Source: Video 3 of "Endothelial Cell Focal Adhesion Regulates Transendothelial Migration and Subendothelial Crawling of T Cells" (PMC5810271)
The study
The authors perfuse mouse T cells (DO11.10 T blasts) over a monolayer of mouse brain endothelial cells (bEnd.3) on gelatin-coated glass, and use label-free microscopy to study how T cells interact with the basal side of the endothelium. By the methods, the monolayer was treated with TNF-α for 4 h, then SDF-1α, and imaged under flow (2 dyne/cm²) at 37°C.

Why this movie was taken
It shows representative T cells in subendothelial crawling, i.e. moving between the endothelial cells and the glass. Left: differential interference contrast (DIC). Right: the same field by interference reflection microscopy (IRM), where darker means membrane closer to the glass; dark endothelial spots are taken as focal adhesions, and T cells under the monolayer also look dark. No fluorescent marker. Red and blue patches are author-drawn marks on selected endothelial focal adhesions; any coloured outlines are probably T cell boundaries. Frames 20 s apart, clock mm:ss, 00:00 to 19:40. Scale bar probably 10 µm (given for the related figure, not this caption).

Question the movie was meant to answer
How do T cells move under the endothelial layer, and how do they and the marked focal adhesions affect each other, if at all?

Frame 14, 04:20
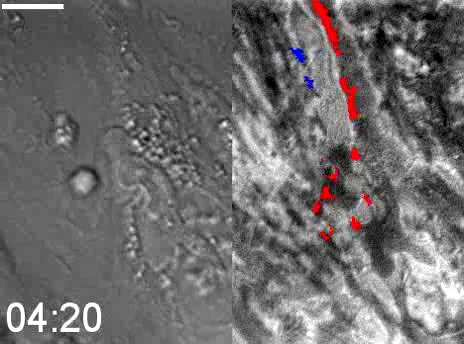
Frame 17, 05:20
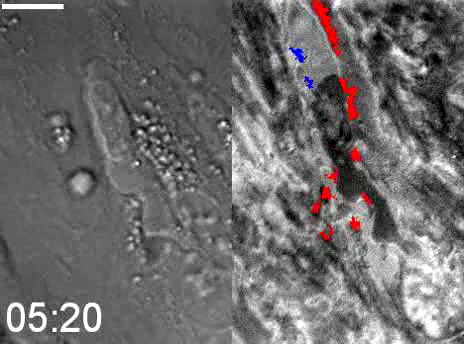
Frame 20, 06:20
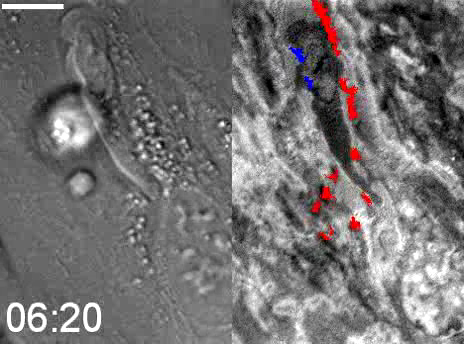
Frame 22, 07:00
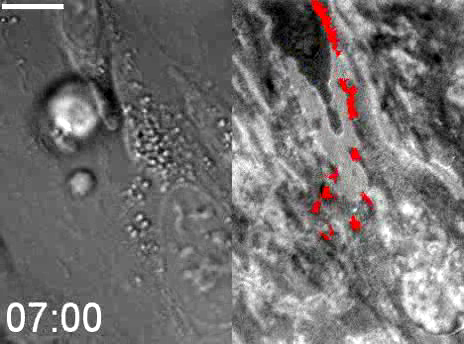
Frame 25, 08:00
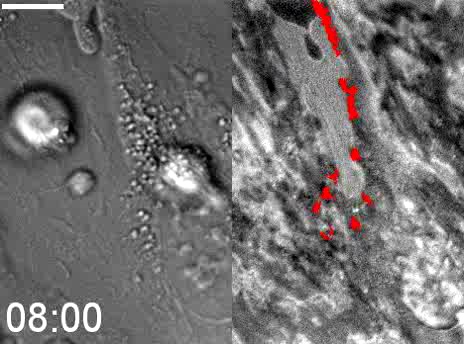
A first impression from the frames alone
Two vacated spaces reseal at very different speeds: the entry pocket within a few minutes, the channel hardly at all. Seen twice: a smooth, sharply bounded pale pocket opens behind each T cell's rear (about 05:00 and 15:00-17:20), gains a bright rim (06:20 and 18:20) and is largely filled or greyed within about a minute (07:00 and 19:00). The channel left by the first cell stays pale from 06:40 until the second cell re-enters at 13:40-14:00, with only partial narrowing. Inference: resealing may depend on whether nearby adhesions survive to pull the base down; the channel lost anchors along one side, or was already a cell border at 00:00.

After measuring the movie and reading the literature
Space under endothelium recovers unevenly after T cell
In one film, the space a T cell left beside an endothelial nucleus began to close within minutes, while its main lane, which was pale before any T cell came, regained its old brightness along the core but stayed about 2-3 micrometres wider along one side around two detached adhesions.

Two T cells in turn crawl under an endothelial layer along one route. The first reader saw the space behind each cell close quickly and the channel stay open. Both appearances are real, but their comparison uses the wrong baseline, and the cause cannot be tested here: there is no junction or adhesion marker and no perturbation.

The pocket is seen in 2 of 2 passages. As the T cell's rear leaves, a smooth grey area gains bright fringes that move inward and merge, as expected if lifted membrane sinks to the glass (inference). Facing fringes narrow from 26 px at frame 55 to 9 px at frame 57. The first collapse takes about a minute; the second is unfinished at the last frame.

The channel was not closed beforehand. A pale lane 5-6 um wide precedes the first T cell. After passage its core regains brightness and texture strength in about 2 min, though the detailed pattern does not return. A neck of the same lane closes in about 3.5 min, then in about 1.7 min after the second cell, so speed varies even at one place.

One margin does not recover. The left edge steps out by about 20 px (3 um) as the first cell arrives and stays for at least 8.7 min. This holds in 4 of 4 bands carrying marks for detached adhesions. It also holds in at least two unmarked bands, while two bands further down show no lasting shift. Thus the widening surrounds the detached adhesions but is not confined to them, and it starts before the marks are removed. On the other side, the one overlay-free band with a clear bulge goes out by 8-9 px and returns. It is one lane and one scorable passage.

Rivals remain. Slow relaxation of pushed cytoplasm could leave the same residue. An endothelial nucleus lies beside the pocket; nucleoli move toward it in both passages, yet much of the first movement follows closure. In Video 2 a pale area stays open beside surviving adhesions, against an adhesion-only rule. Neither other movie can test the widening.

The source paper's Fig 6C already shows slow, variable recovery, and its Fig 6A labels the detached adhesions. PMC8167051 disputes such IRM adhesion readings under leukocytes. What is left as new is a spatial detail in one lane. I rate it a modest new case of known behaviour; many passages sorted by adhesion loss would decide.

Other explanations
1. Pre-existing cell border or arch explains the pale lane alone. For: pale from frame 1, core returns to baseline. Against: left margin does not return. Likely for the core (0.6), about 0.25 for everything. No junction marker.
2. Mechanical set: the T cell pushed the left margin out and soft cytoplasm has not yet relaxed, whatever the adhesions do. For: widening extends to unmarked bands; the paper's slow viscoelastic recovery. Against: no recovery trend in the marked bands for 8.7 min, while the right margin returns. About 0.35.
3. Adhesion survival alone sets closure speed (first reader). Against: pale area beside surviving adhesions in Video 2; neck closure differs about twofold between passages with the same marks. About 0.15.
4. Nuclear return closes the pocket. For: nucleoli move toward it, +6 px (frame 17), 0 (22), -11 (31); +6 (48), -2 (60). Against: much of the first motion follows closure, and both borders move. Contributor, about 0.4.
5. Overlay, drift or contrast artefact. Under 0.05 for the left step; serious for right-edge bands at y16-56 and y88-120.
6. Pocket is the transmigration pore: no pore seen. About 0.1.

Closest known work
Nearest: PMC5810271 (opened, source), Fig 6C/D: slow partial recovery of the endothelial base after T cell passage. Same phenomenon; left as new is only the spatial detail (core returns, one margin does not, pocket collapses via fringes) in one lane. PMC4800500 (opened, passages): T cells under control endothelium go round nuclei with little deformation; lamin-A-depleted nuclei are deformed more; no timing of vacated space in passages read. PMC8167051 (opened, passages): neutrophils pass between intact adhesions, and it disputes IRM evidence for adhesion weakening because the T cell signal interferes; this also weakens the 'detached' label here. PMC4737874 (opened, passages): pores close directly behind leukocytes by RhoA contractility; a different structure. PMC12053001: listing only, not opened.

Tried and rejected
Segmentation of smooth pale area by local sd was too noisy. Correlation with the pre-passage image did not show clean recovery: lane y90-120 stays at 0-0.5 after passage, y120-150 reaches about 0.65, and the pocket stays below 0.45, so 'back to baseline' holds for core brightness and texture strength, not for the detailed pattern. The tight claim 'widening only at the detached marks' was tested by bands and rejected. Adhesion-only closure rejected (Video 2). Right-edge bands covered by red overlay not relied on. Six literature searches gave no direct match.

